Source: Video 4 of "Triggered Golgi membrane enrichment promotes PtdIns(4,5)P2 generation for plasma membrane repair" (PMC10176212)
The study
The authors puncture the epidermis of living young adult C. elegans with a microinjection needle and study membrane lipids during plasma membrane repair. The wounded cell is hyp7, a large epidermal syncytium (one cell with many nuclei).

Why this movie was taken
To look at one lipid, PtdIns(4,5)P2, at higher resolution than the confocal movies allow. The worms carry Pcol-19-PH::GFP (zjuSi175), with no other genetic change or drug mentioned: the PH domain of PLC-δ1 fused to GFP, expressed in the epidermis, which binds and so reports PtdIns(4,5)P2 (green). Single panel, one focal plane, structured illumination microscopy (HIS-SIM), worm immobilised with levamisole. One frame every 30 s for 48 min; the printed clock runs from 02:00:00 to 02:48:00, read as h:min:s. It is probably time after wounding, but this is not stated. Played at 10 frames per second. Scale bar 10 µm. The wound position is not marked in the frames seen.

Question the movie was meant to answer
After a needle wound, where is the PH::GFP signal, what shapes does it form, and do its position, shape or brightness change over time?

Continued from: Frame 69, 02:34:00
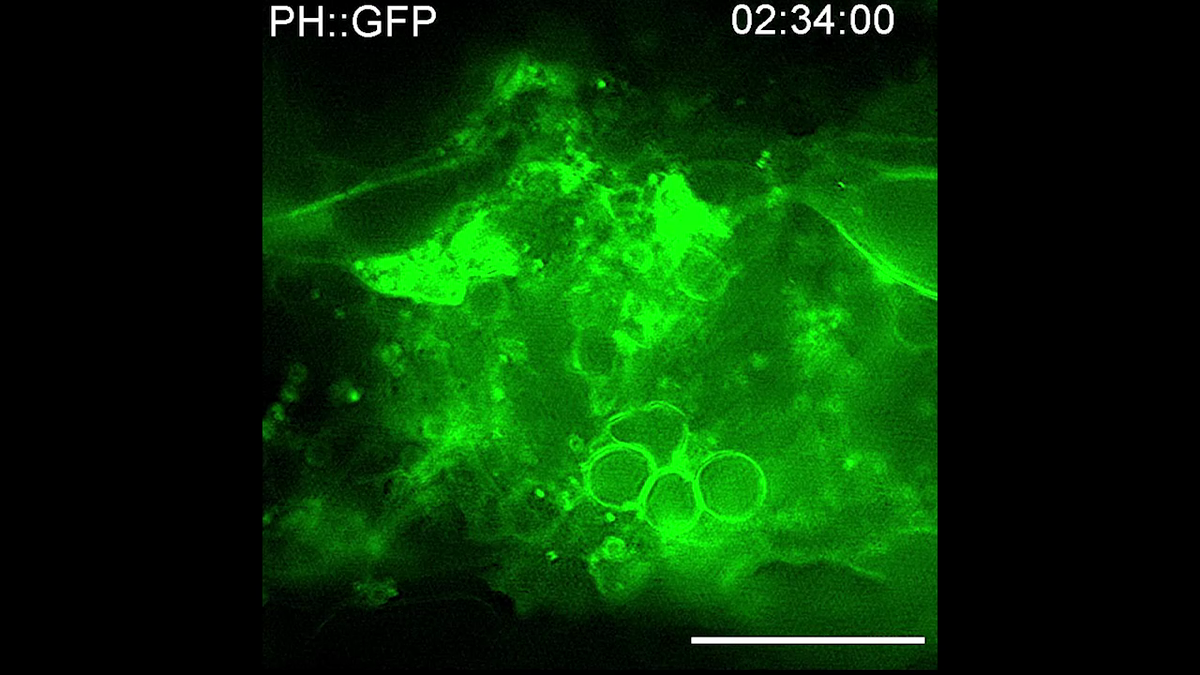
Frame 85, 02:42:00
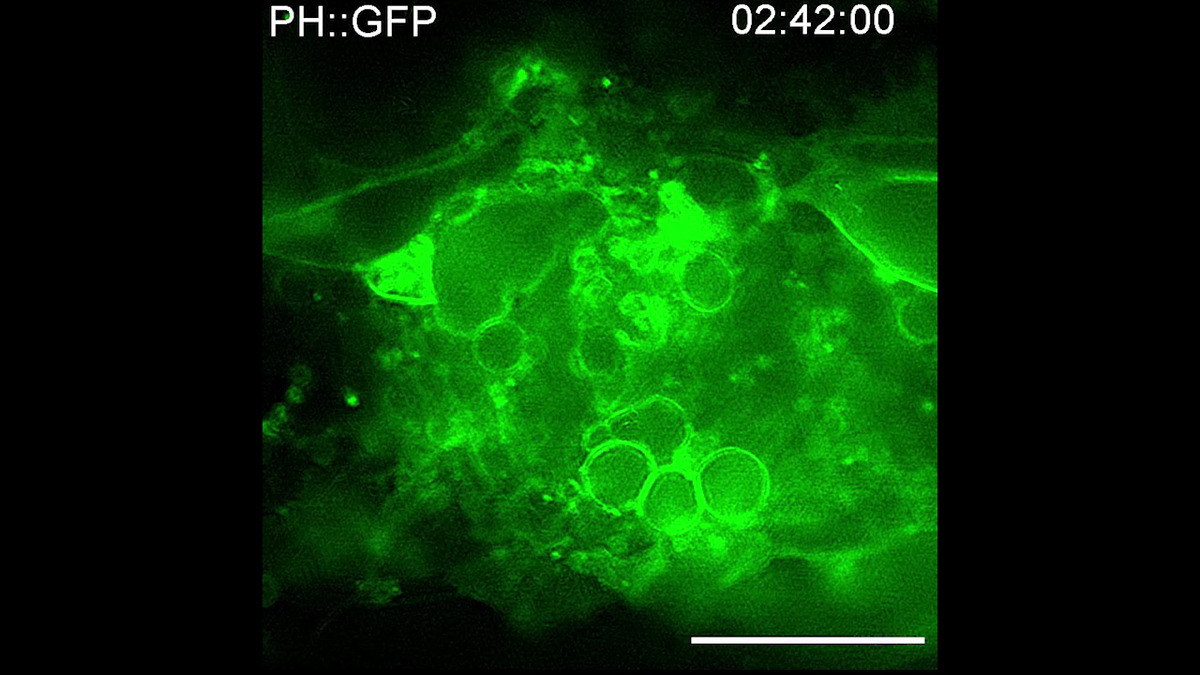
Hyp7 opens a large compartment in two jumps where the elongated mass was packed. The mass's inner end already faced a darker area. Between 02:37:30 and 02:38:00 that end retreats about 1 µm, exposing a dark pocket with a partial rim. The mass then holds until a second jump, between 02:41:00 and 02:41:30, when the pocket replaces its inner half; it now spans about 7 by 6 µm. The neighbouring 2 µm ring is displaced nearly 2 µm away from it, mostly in the last minute, while the shared-wall cluster and borders hold. This favours physical expansion over refocusing.

Fluid entry or fusion with a hidden vacuole could drive such stepwise jumps, but so could a deep infolding or underlying tissue bulging into the plane. Its thin, scalloped lower wall looks less taut than the rings. Packed membrane may have unfolded into this wall or been pushed out of plane; local PtdIns(4,5)P2 loss is also possible.

The largest cluster ring is about 3 µm across, and the ring touching the star-shaped mass has widened from about 2 to 2.4 µm. The upper compartment's pointed end now holds a small chamber, so its smooth dome did not last. The lower-edge sheet stops gaining area by about 02:40.

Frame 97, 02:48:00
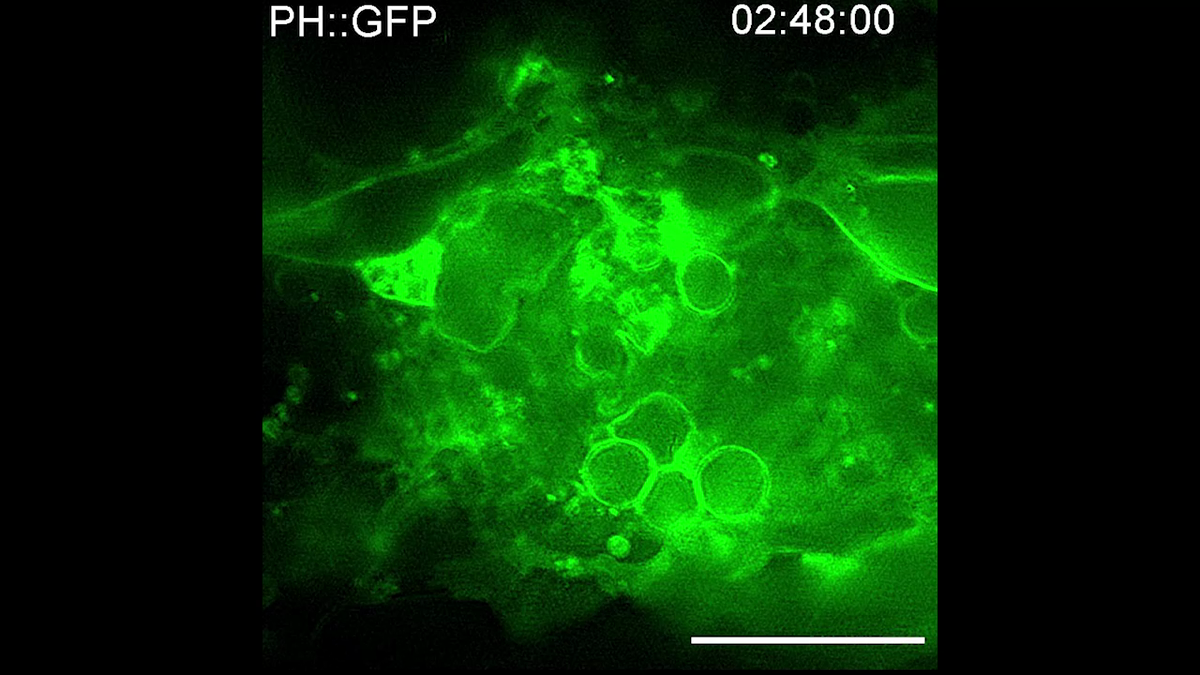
Hyp7 now holds the large pocket open without another jump. Its lower lobe reaches only about 0.7 µm farther and keeps a thin, rounded wall, so the expansion was brief and then settled. The displaced neighbouring ring was already faint by 02:45:30 and then lingers as a dim disc, more like drifting out of focus than fusing with the pocket.

Between the pocket and the star-shaped mass, some of the small rings have given way to dense patches by 02:45:30, probably through crowding or folding of membrane, though PtdIns(4,5)P2 could also have risen locally. One small ring has instead sharpened under the star-shaped mass at 02:44:30, in a step that also sharpens the larger ring's doubled wall, so a slight refocus contributes. That larger ring stays about 2.4 µm across. In the cluster, the upper compartment's small end chamber flattens by 02:47:00 while the compartment's own wall stays continuous and draws to a point; this looks more like collapse or defocus than merging.

Between 02:45:30 and 02:46:00 a filled body about 1 µm across appears in a dark cavity below the cluster, so it probably moved into the plane. Its bright interior suggests enclosed cytoplasm containing probe, perhaps a bleb, or a vesicle's cap. The PtdIns(4,5)P2-bearing membrane is still remodelling when the movie ends.

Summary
PtdIns(4,5)P2 helps link plasma membrane to actin and vesicle traffic. PH::GFP shows where hyp7 carries it while its membrane remodels, probably two hours after puncture. At 02:00:00 the lipid marks packed masses, fine tubule-like strands, borders and closed rings. Fine membranes change within 30 s, while masses and borders mostly hold; between 02:01:30 and 02:02:30 the strand joining two masses gives way to folded loops.

Over 48 min the cluster compartments become rounder and larger in section: the largest goes from about 2.4 by 2.0 to 3.1 by 3.0 µm, fastest before 02:18:00. A solitary ring swells from about 1.3 to 1.8 µm, then fades within 90 s by 02:15:00. Fluid uptake or membrane addition could cause the growth, though one plane cannot measure volume. From 02:26:30 to about 02:40 a thin sheet spreads from the lower edge. The smallest mass loosens by 02:34:00. In two jumps, at 02:37:30–02:38:00 and 02:41:00–02:41:30, a roughly 7 µm pocket replaces half the elongated mass and displaces a neighbouring ring, then settles. Membrane is still remodelling at 02:48:00, with no sealing or return to a smooth sheet visible.

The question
The movie answers this partly. PtdIns(4,5)P2-bearing membrane forms irregular masses, clustered and single rings, loops, thin strands, border lines and diffuse patches across a broad disturbed region (02:00:00). Position and shape clearly change: compare 02:00:00 and 02:02:00 for the joining strand, 02:10:00 and 02:34:00 for the rounding cluster, 02:26:00 and 02:34:00 for the spreading sheet, and 02:34:00 and 02:48:00 for the pocket. Brightness changes locally, with the smallest mass weakening and new patches appearing, but focus, bleaching and membrane folding prevent reading this as lipid amount. The unmarked wound and missing early frames mean this movie alone cannot show recruitment. The study's other movies help: unwounded hyp7 has only scattered spots, and bright masses build up around wounds over 90 min, together with a general membrane marker. The masses here are therefore probably wound-induced and partly reflect extra membrane.

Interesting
1. The cluster rings and the late pocket contain haze as bright as, or slightly brighter than, their surroundings (02:34:00 for the rings, 02:48:00 for both). They may enclose cytoplasm rather than clear fluid, which would weaken my vacuole reading, or the haze may be out of focus. Confidence: low. Test: z-stacks with a soluble cytosolic marker and an extracellular dye.

2. The star-shaped mass sits where two smooth borders converge on an even wedge like the seam of the unwounded worm, and the elongated mass meets a border on its other side (02:00:00, 02:34:00). Damaged membrane may gather at an interrupted seam–hyp7 boundary. Confidence: moderate for the alignment, low for the cause. Test: image a junction marker such as AJM-1 before and after wounding.

3. A diffuse bright body near the tissue edge fades over about 35 min, with a brief local bright spot near 02:29–02:31, while the field as a whole does not dim and the seam-like wedge brightens. Uniform bleaching alone is therefore unlikely; membrane dispersal, lipid loss or focus drift could explain it. Confidence: high for fading, low for cause. Test: z-stacks with a general membrane marker alongside PH::GFP.

